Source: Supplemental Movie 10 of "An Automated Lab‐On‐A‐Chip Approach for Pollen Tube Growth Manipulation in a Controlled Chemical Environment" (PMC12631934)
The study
The authors grow single lily (Lilium longiflorum) pollen tubes in a microfluidic chip with a 400 µm-wide main channel. Side-by-side laminar streams of growth medium carry different calcium concentrations. Software tracks the tube tip and the boundaries between streams, and adjusts the pump flow rates at constant total flow.

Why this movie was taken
It is one of the automated experiments. The opening title card gives middle streams 130 µM calcium (the optimal medium), side streams 2.5 mM, speed-up x50. Single-panel greyscale fluorescence: pollen tubes are stained with CaGreen (intracellular calcium indicator), and Fluo-3 in the medium reports free calcium and shows the streams. Tracker overlays: the box is the region of interest around the tracked tip, white dots are points sampled on detected stream boundaries, and the black line is probably the tracked tube centreline (not stated). Frame number and processing rate are printed. Recordings took one frame every 3–5 s; no clock or scale bar is seen in the frames checked.

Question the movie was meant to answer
How does a growing pollen tube tip behave when the system tries to place a calcium boundary at it?

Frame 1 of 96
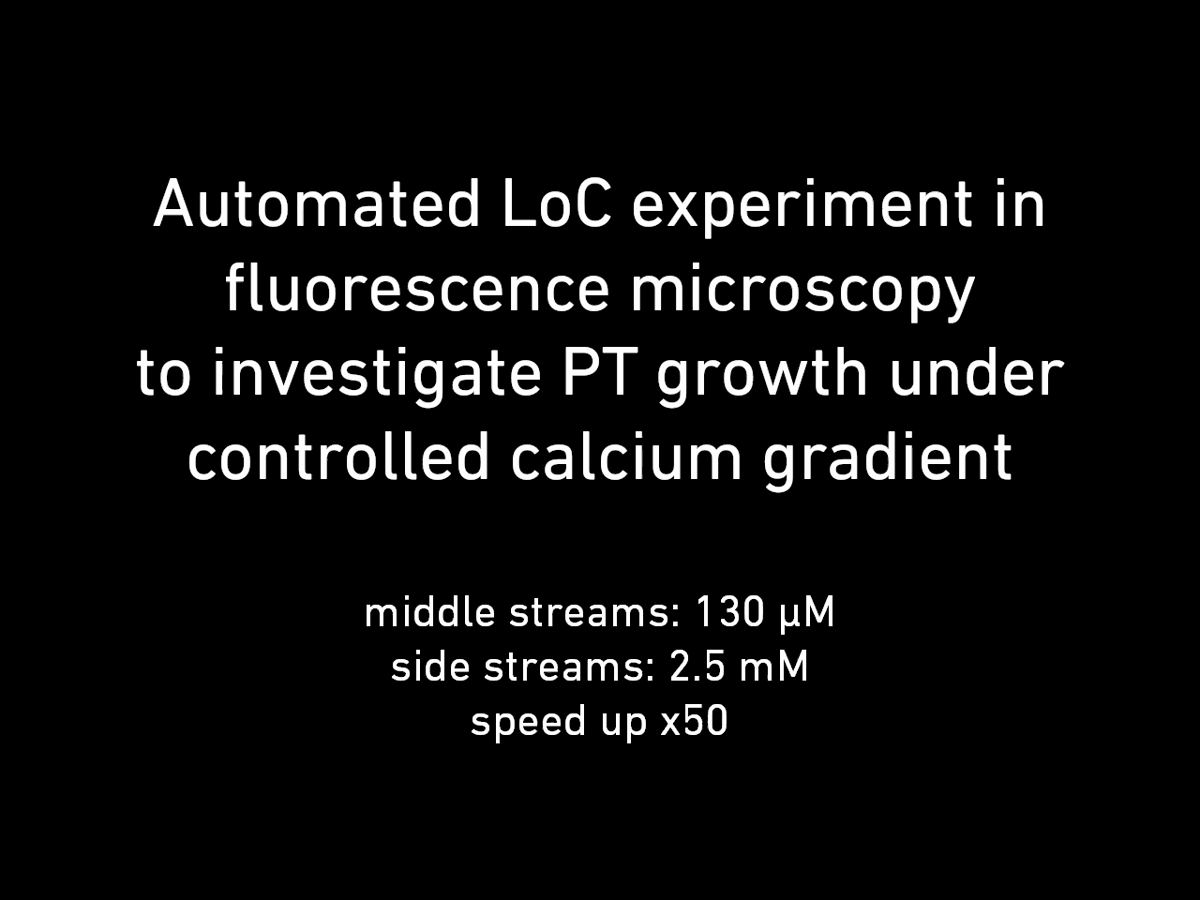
A lily pollen tube is a single cell that elongates only at its dome-shaped tip, where secretory vesicles fuse and deliver new membrane and pectin while turgor stretches the soft wall. From other work, calcium enters through channels at the apex and keeps a steep, tip-focused cytosolic gradient that, with actin and Rho-type GTPases, helps decide where vesicles fuse and so where the tube heads. External calcium also acts on the wall: it cross-links de-esterified pectin (PMC4844286), so too little weakens the tip and too much can stiffen it and slow growth.

The experiment asks what the tip does when a calcium boundary is steered onto it, with optimal 130 µM medium in the middle streams and roughly 19-fold more, 2.5 mM, in the side streams. One flank of the apex could then meet far more calcium than the other, and the tube might turn, slow, stall or simply grow on. CaGreen will report calcium inside the tube and Fluo-3 the calcium outside. The study's own calibration at the medium's acidic pH follows calcium up to about 1 mM, so the side streams should look brighter, though 2.5 mM lies beyond that range.

This frame is only the title card, so no tube is visible and its starting growth, direction and calcium state remain unknown.

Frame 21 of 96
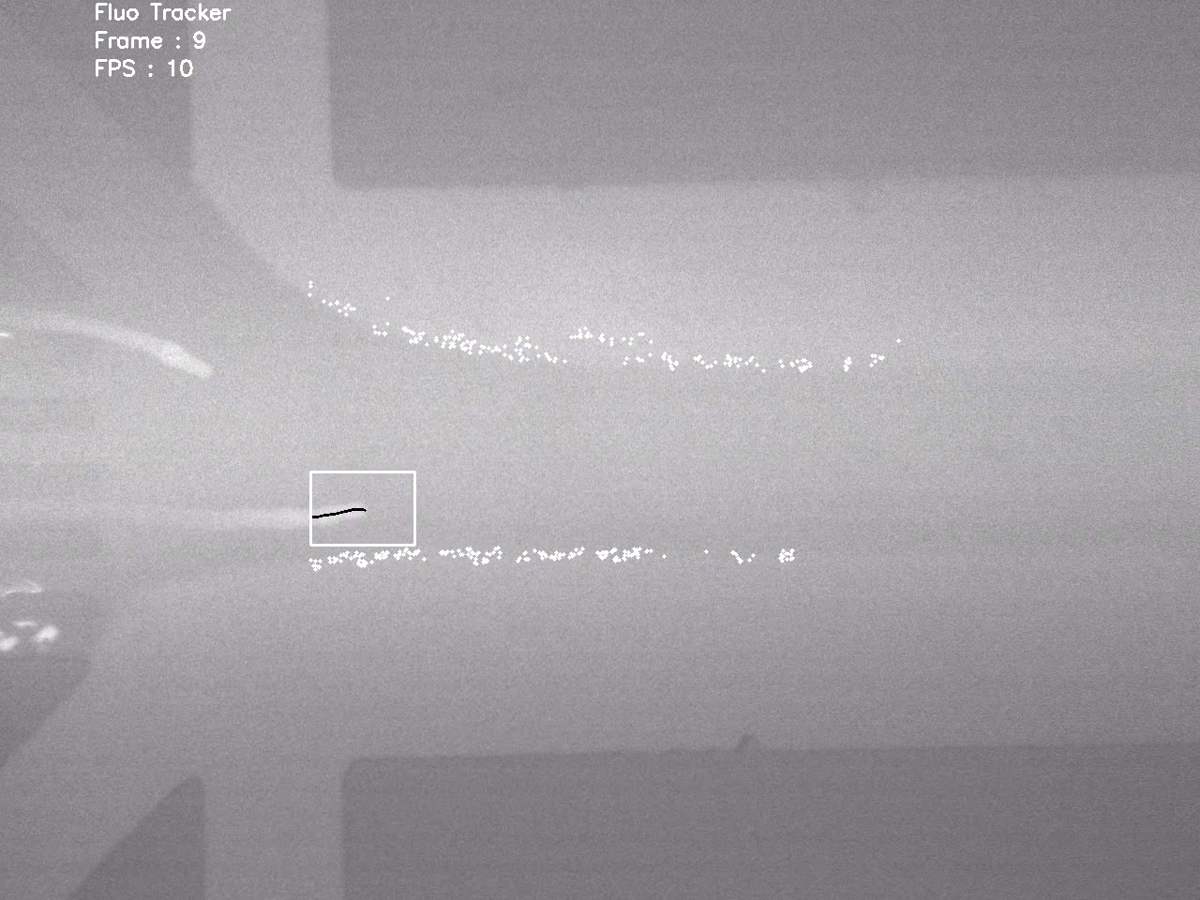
The tracked pollen tube now projects from its guide channel into the middle stream, so its apex should be bathed mainly in 130 µM calcium. Taking the main channel as 400 µm wide, the tip lies about 30 µm from the nearer detected boundary and well over 100 µm from the other. The calcium boundary is therefore close to one flank but not yet on the tip, although diffusion could blur it toward the cell.

The last stretch of the tube angles slightly, by about 9°, away from the nearer boundary, but one view cannot show whether the tip turned or simply emerged that way. Growth rate is also still unknown.

CaGreen brightens along the last 100 µm or so of the tracked tube, to about 15% above the medium just behind the tip. That is far longer than the tip-focused calcium gradient known from lily, so dye distribution or focus probably shapes it, and the apex itself cannot be read against Fluo-3 and the tracker line. A neighbouring tube, further upstream, is brighter near its end, which could mean higher calcium or just more dye. Fluo-3 brightens by only about 5% into the side stream beside the tip, enough to place the boundary but not to measure calcium.

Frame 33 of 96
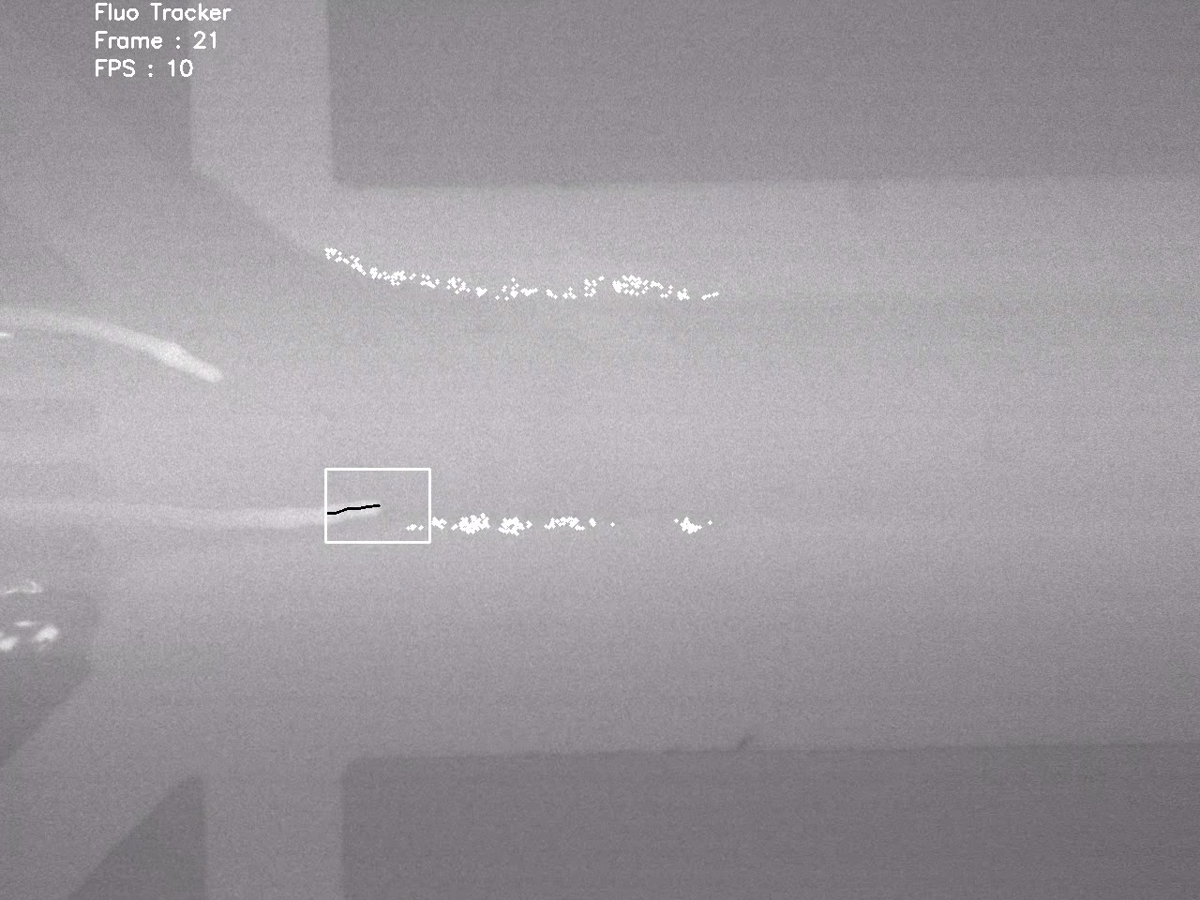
The tracked tube is growing steadily while the calcium boundary closes on one flank of its apex. Its tip has advanced about 11 µm; at 3–5 s per frame, that is roughly 11–18 µm/min, a healthy pace for lily, so vesicle delivery and turgor-driven wall stretching are evidently keeping up. The neighbouring tube has advanced too, by roughly 8 µm.

The nearer boundary has moved gradually from about 30 to about 13 µm off the tip's axis, roughly one tube diameter, while the far boundary has shifted the same way. That fits the pumps rebalancing the side streams, so the narrowing gap comes mainly from flow, not from the tube turning. Detection is patchy beside the apex, and diffusion could already carry some extra calcium to that flank.

The tip keeps its shallow slant away from the boundary, with no clear new bend or stall. Since the slant came before this approach, it is not evidence of avoidance. CaGreen shows no readable change at the apex.

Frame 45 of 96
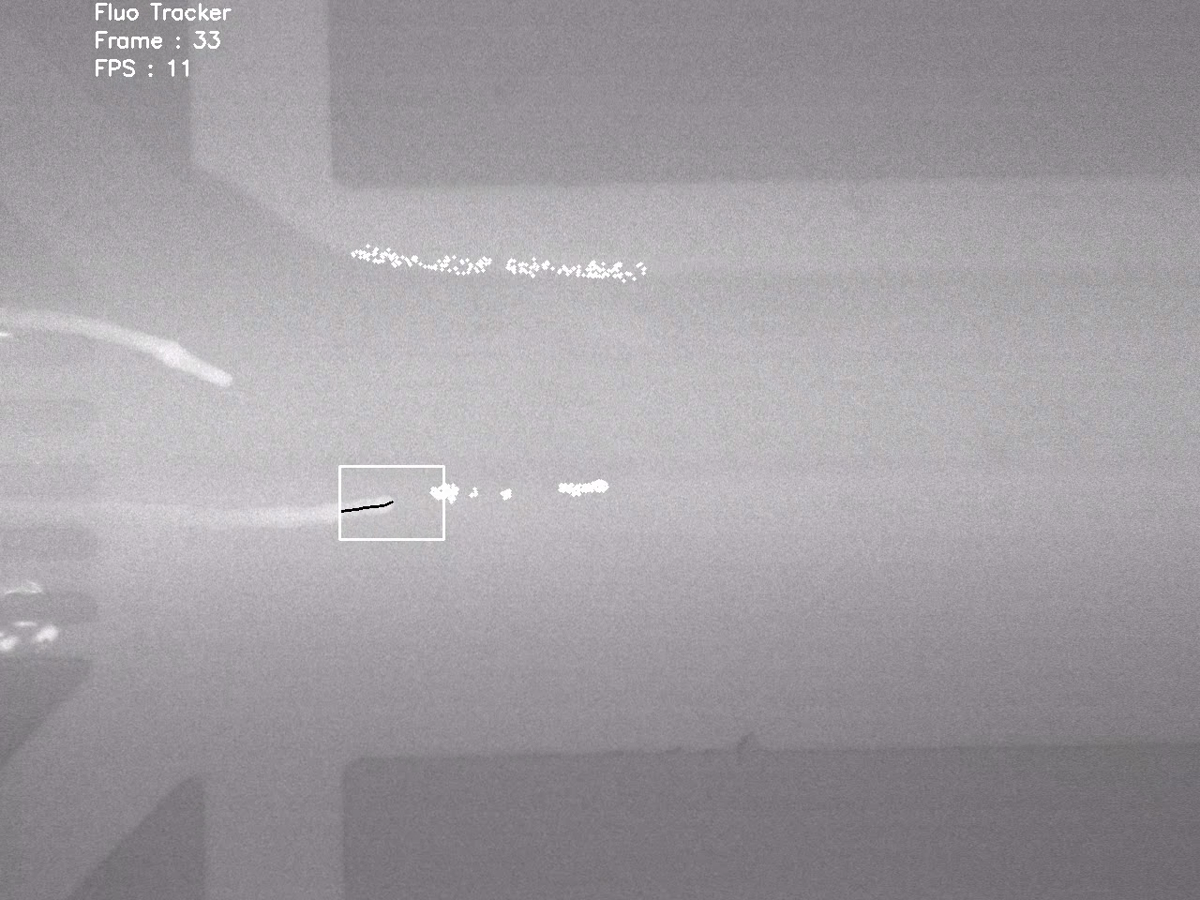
The tracked tube keeps growing as the calcium boundary sweeps across the line of its apex, with no visible turn or stall so far. The boundary drew level with the tip about midway through the interval. Its detected points, and the step in Fluo-3 just ahead of the tip, now lie about 7–12 µm beyond the tip's axis, a little more than a tube radius. Upstream, the brighter Fluo-3 has also spread to the mid-channel side of the shank. The apex therefore now sits mainly in the 2.5 mM stream, with its opposite flank nearest the drop toward 130 µM. The far boundary shifted the same way, so flow steering still drives this.

The tip advanced about 10 µm, close to before, and kept its shallow slant of 8–9°, which now points toward the boundary. Vesicle delivery and wall yielding evidently continue; any pectin stiffening by extra calcium is too small or too early to show. The exposure has lasted only about 20–35 s, and reorientation could take longer. CaGreen remains unreadable at the apex against bright Fluo-3.

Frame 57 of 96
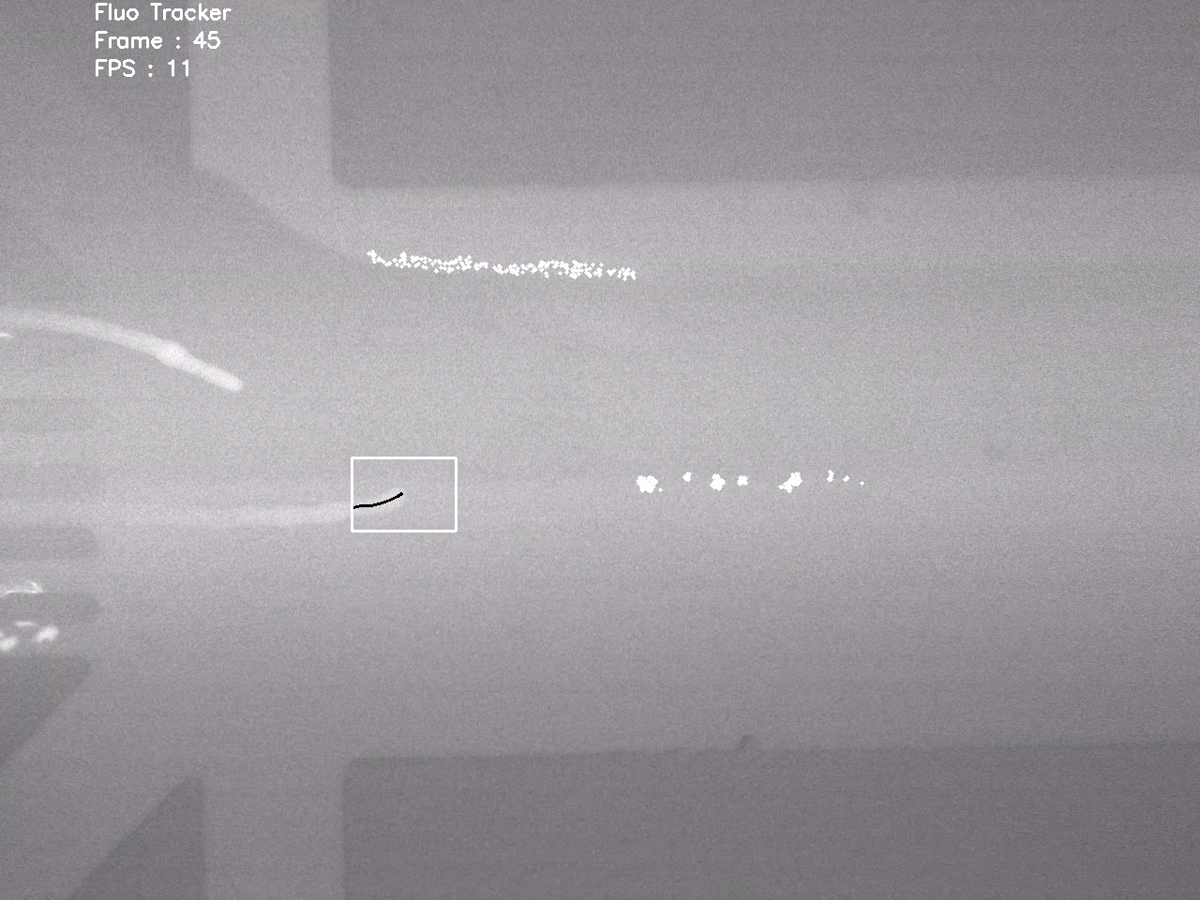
The tracked tube keeps growing at about its earlier pace, roughly 9 µm, and its apex now turns toward the calcium boundary, in the direction of the 130 µM middle stream. The heading of its last 20 µm or so swings steadily from about 9° to 22°, and becomes visible some 25–45 s after the boundary passed over it. The shank behind hardly shifts in this interval, so this is mainly new growth rather than flow pushing the tube sideways.

The Fluo-3 step runs on the mid-channel side, moving out to about 14 µm beyond the tip's axis and then easing back to 7–9 µm. Brighter medium lies along both flanks, so the apex sits in the 2.5 mM stream and is turning down the calcium gradient, with its inner flank nearest the drop.

Uneven wall yielding could explain the bend: extra calcium may shift vesicle fusion toward the middle-stream side, but stiffer pectin on the outer flank alone would turn the tip the other way. Spontaneous wandering remains possible. The untracked neighbour, still in the middle stream, advanced about 8 µm and did not steepen. CaGreen gives no readable apical change.

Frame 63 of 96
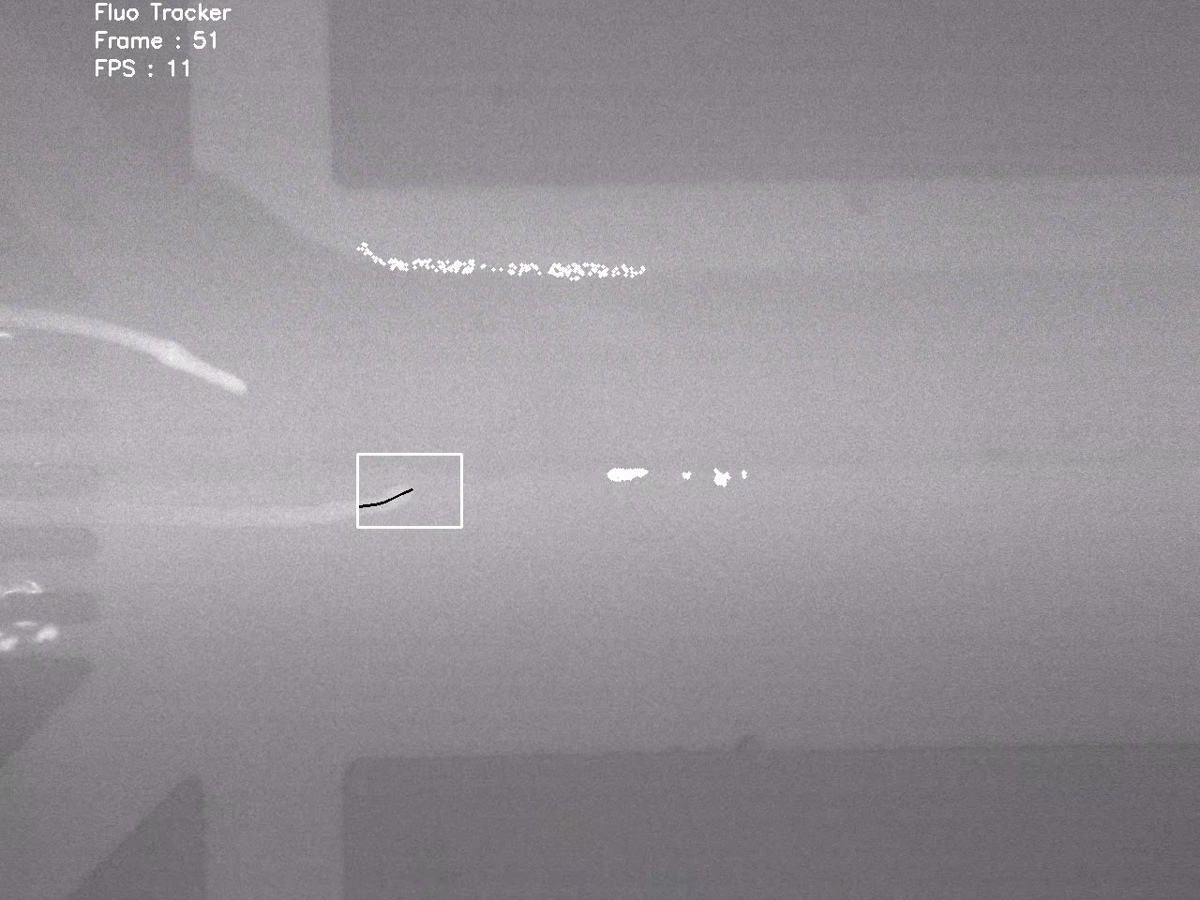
The tracked tube keeps growing beside the calcium boundary, and its turn toward the 130 µM middle stream is levelling off: the last 20 µm reaches about 25°, only a few degrees steeper than before. The tip gains about 6 µm, limited by jitter in its detected end, and the neighbour about 4 µm. At 3–5 s per frame this fits their earlier pace, so vesicle delivery and wall yielding continue.

Detected boundary points briefly fall level with the tip, then more distant ones lie about 11 µm toward the middle stream. The Fluo-3 step itself stays about 7–10 µm beyond the tip's axis throughout, and the far boundary barely moves, so the swing is mostly detection noise. The apex remains on the 2.5 mM side, with its inner flank probably in the blurred edge of the interface.

As the change in heading slows while the gradient persists, newly formed tube seems to be settling onto a growth axis held by apical polarity. CaGreen still reveals no readable apical change.

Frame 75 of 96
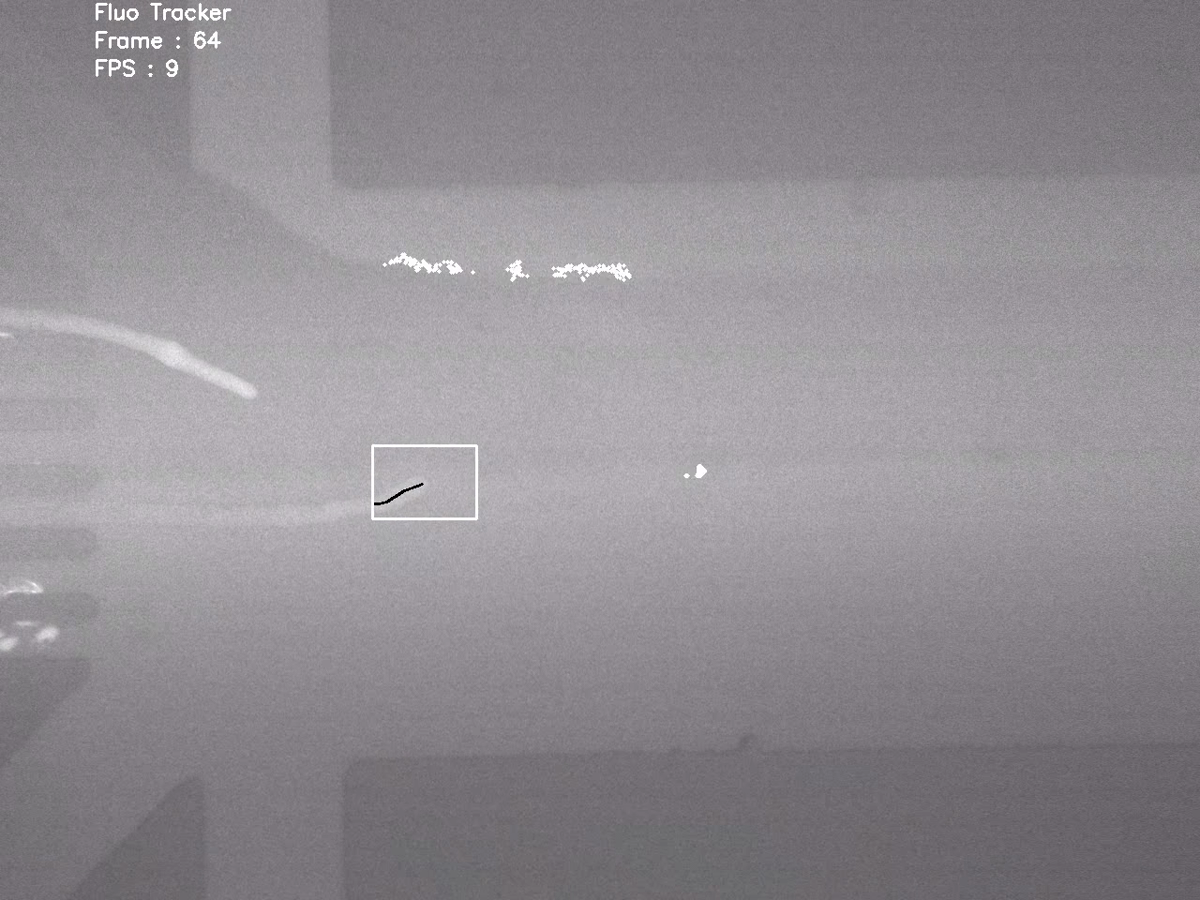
The tracked tube keeps building new wall along the slanted axis it has already adopted, growing just inside the 2.5 mM stream with the calcium boundary roughly a tube diameter from its axis. The tip gains about 12 µm over 13 recorded frames, roughly 11–19 µm/min, and the neighbour about 8 µm. Neither cell shows a stall, so turgor and vesicle supply still outpace any calcium stiffening of the pectin.

The Fluo-3 step just ahead of the tip stays about 9–13 µm beyond its axis, although individual boundary points sometimes fall closer. The tip moves about 5–6 µm sideways and the step drifts roughly the same way, so the cell draws little nearer to the 130 µM medium. The inner flank still faces the drop in calcium across a blurred interface.

The terminal slant, about 24–27°, changes no more than tracking jitter. A held heading in a persisting gradient favours stable apical polarity over a fresh calcium-guided turn. CaGreen shows no readable apical change.

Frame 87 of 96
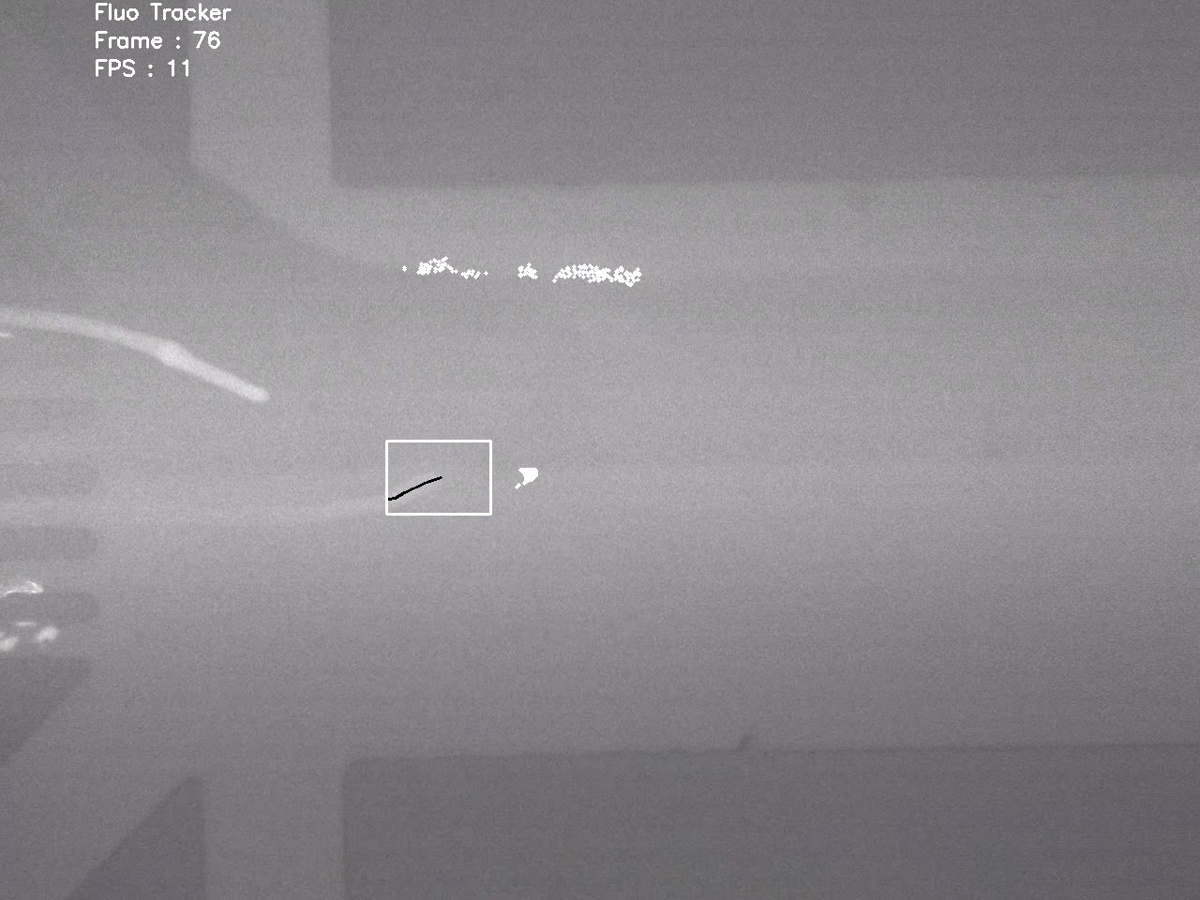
The tracked tube grows on along its established slant, still inside the 2.5 mM stream with the calcium boundary a little less than a tube diameter from its axis. The tip gains about 10–13 µm, roughly 10–22 µm/min at 3–5 s per frame, and the neighbour about 8–9 µm. Vesicle delivery and turgor-driven wall yielding therefore continue without a stall, at a pace indistinguishable from before.

A few boundary points now match the tip to within a few micrometres, but they jump along the channel and lie well ahead of the apex. The Fluo-3 step is steadier and stays about 8–10 µm beyond the tip's axis. The tip moved about 3–4 µm sideways and the step about 2 µm the same way, while the far boundary edged inward by a similar amount, so both growth and flow adjustment probably set the gap.

The terminal slant stays near 24°. With one flank near the drop in calcium, the absence of a fresh turn suggests that internal polarity outweighs any external asymmetry over this roughly one-minute interval. A slower response remains possible, and CaGreen shows no readable apical change.

